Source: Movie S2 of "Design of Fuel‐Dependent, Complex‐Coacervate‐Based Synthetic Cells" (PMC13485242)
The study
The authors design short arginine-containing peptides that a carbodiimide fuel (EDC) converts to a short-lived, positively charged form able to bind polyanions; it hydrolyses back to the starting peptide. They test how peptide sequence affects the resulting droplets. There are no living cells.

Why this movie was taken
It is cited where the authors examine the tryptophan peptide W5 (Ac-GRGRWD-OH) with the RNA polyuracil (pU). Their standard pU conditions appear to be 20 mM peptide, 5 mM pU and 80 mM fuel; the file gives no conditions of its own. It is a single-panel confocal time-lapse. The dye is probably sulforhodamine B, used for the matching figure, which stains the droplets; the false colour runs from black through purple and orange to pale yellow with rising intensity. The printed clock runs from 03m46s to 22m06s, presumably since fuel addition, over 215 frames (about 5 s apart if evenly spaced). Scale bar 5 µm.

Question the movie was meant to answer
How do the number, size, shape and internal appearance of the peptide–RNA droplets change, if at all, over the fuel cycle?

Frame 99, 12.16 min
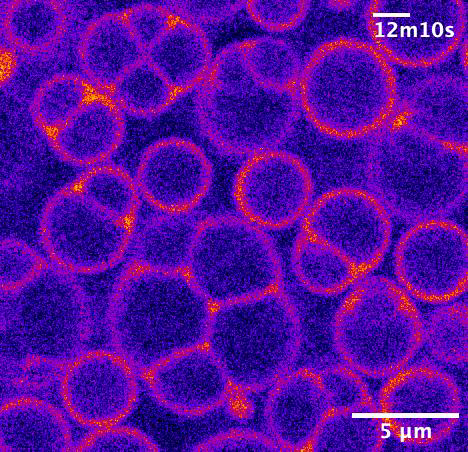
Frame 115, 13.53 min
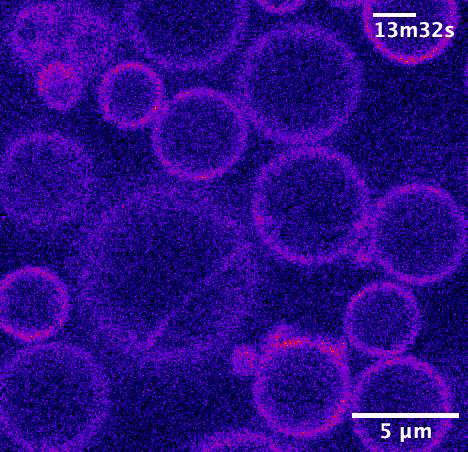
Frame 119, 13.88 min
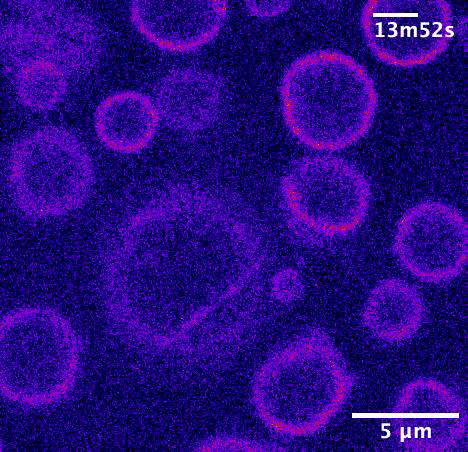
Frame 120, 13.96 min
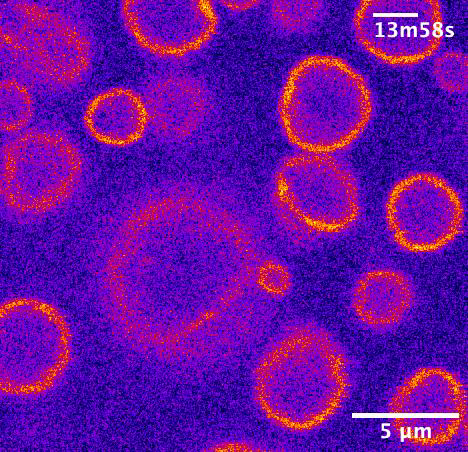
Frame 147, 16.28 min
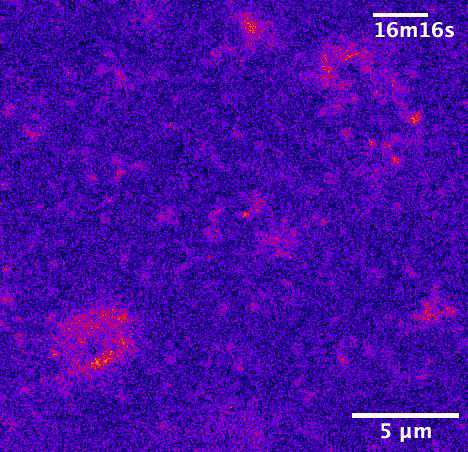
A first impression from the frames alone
Torn shells keep strong contrast and sharp curved arcs but no longer round up. Seen: from about 14 min 13 s shells become angular, gap open and persist as curved arcs with free ends for tens of seconds, while arc material looks by eye about as bright as intact rims in the same detector setting. Earlier, a broken wall retracted within 5 s. Established: near a critical point, interfacial tension and the composition difference both fall. Inference: a loss of retraction while dye contrast stays high argues against simple vanishing tension, the notes' favoured reading, and raises the possibility of a transient gel or RNA- or tryptophan-rich skin that yields by fracture before dispersing. Dye enrichment need not track polymer density, so this is not decisive.

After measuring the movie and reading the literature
Torn RNA droplet shells rarely round up again
As fuel runs out, hollow peptide–RNA droplets tear into bright curved pieces, and in the one movie where they could be counted, 73 of 76 tracked pieces did not round up again while in view (typically about 35 seconds).

What is untested comes first. No FRAP, labelled polymer, matched laser dose or tryptophan-free control exists for these shells, so whether the wall gels or fractures cannot be decided here. In this movie only one torn shell could be tracked automatically; the count below comes from its companion, S3.

These droplets exist only while fuel keeps the peptide charged. Late in the cycle they hollow out into shells, and the question is how the shells fail. In the main movie they become angular from about 14 min, open, and persist as arcs. Closed rings fall from 4-5 per frame to none by frame 136, and torn rims keep about four fifths of the closed-rim signal. The reader's contrast with a wall that retracted in 5 s is overstated: most of one film went, but stubs lingered in both films seen.

Early on the material flowed. Two of two fusions rounded in 5-15 s. In S3, 76 of 251 tracks tore, and 3 of the 76 re-rounded; median follow-up was only about 35 s, and one track reached 12 frames. Their rim signal ended at 0.93 of its start. Against a simple reading, torn objects counted as open in only 60% of later frames. In a random sample several turned into discs or rings for a while, as tumbling bowls or linking errors would. One shell seemed to last 150 s and flatten, but its late identity is uncertain.

With pSS (S1) shells mostly shrink while round: 2-8% are gapped late. The tracker still flags 13 of 123, of which 4 re-rounded. Fig 1E agrees with round pSS shells. That is one movie per condition, and the RNA samples received more laser light. The link to RNA is therefore an association.

I favour a residual wall with raised effective viscosity or partial arrest and weaker tension. A very low-tension liquid remains a serious rival: a related pU phase was liquid by FRAP and still burst. Gaps may start where uneven walls dissolve first.

The event itself is in print. Fig 4B shows it and calls the pieces offspring, and the text invokes solid speckles of long pU. The nearest earlier paper, PMC7560875, has non-spherical fragments surviving tens of seconds. What remains is modest: a count showing that torn walls seldom re-round, and a contrast with pSS. It is a new case of a known kind.

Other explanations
1. Still-liquid wall with very low tension, sole cause: about 30%. For: related pU shells swell, burst and are liquid. Against: sharp, bright rims persist in S3, though dye may not track polymer.
2. Patchy dissolution of an uneven wall opens the gaps (compatible with the above, about 50% for most gaps). For: thick and thin sides before tearing (S2 frames 107-112; S3 103-108). Against as the whole account: a liquid remnant should still round up.
3. Tumbling bowls cut by the focal plane: about 5% as the whole account, but certainly adds noise. For: open tracks alternate with discs and rings; walls come and go out of plane. Against: field-wide conversion in S3, little in S1.
4. Laser or display artefact: below 5% as the source of the arcs. Deformation starts before frame 120, S3 has no late step. Light damage is not excluded: polyU imaged at 1-2% laser, pSS at 0.5%.
5. Adhesion to the coated glass: about 5%. Against: arcs translate and rotate.

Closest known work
Nearest opened: PMC7560875 (Donau 2020, passages): arginine peptide with poly-U; vacuoles, lost roundness, protrusions pinch off, non-spherical fragments survive tens of seconds. Left as new: tracked counts showing that torn walls seldom re-round, and the S1 contrast.
PMC13485242 (source, opened): same event, speckle explanation; no wall shape or mechanics.
PMC9828839 (passages): pU shell swells, bursts, fragments; pU phase more liquid by FRAP. Evidence that gel is not required.
PMC10582082 (passages): pSS spherical shells, liquid by FRAP, can collapse back to a droplet.
PMC13031873 (passages): G-rich DNA gives persistent, trapped poly-U shells with lower peptide mobility.
PMC9400878 (passages): vacuoles, then division into smaller droplets.
Wenisch et al., Chem, on offspring: not reached; it may contain the shell detail.

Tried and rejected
Summed RGB as intensity: this colour map is not monotone in it. Low solidity as openness: flags S1 objects too. Gap fraction in crowded frames is unreliable (S1 33 of 112 at frame 140; S3 6 of 15 at 108). Skeleton contour length too noisy for a retraction rate. Automatic tracking in S2: 6 tracks, 1 torn, too few. The single 150 s track is kept only as an example, since just 1 of 76 automatic tracks reached 12 frames. Literature searches on shell fracture or buckling found nothing closer.

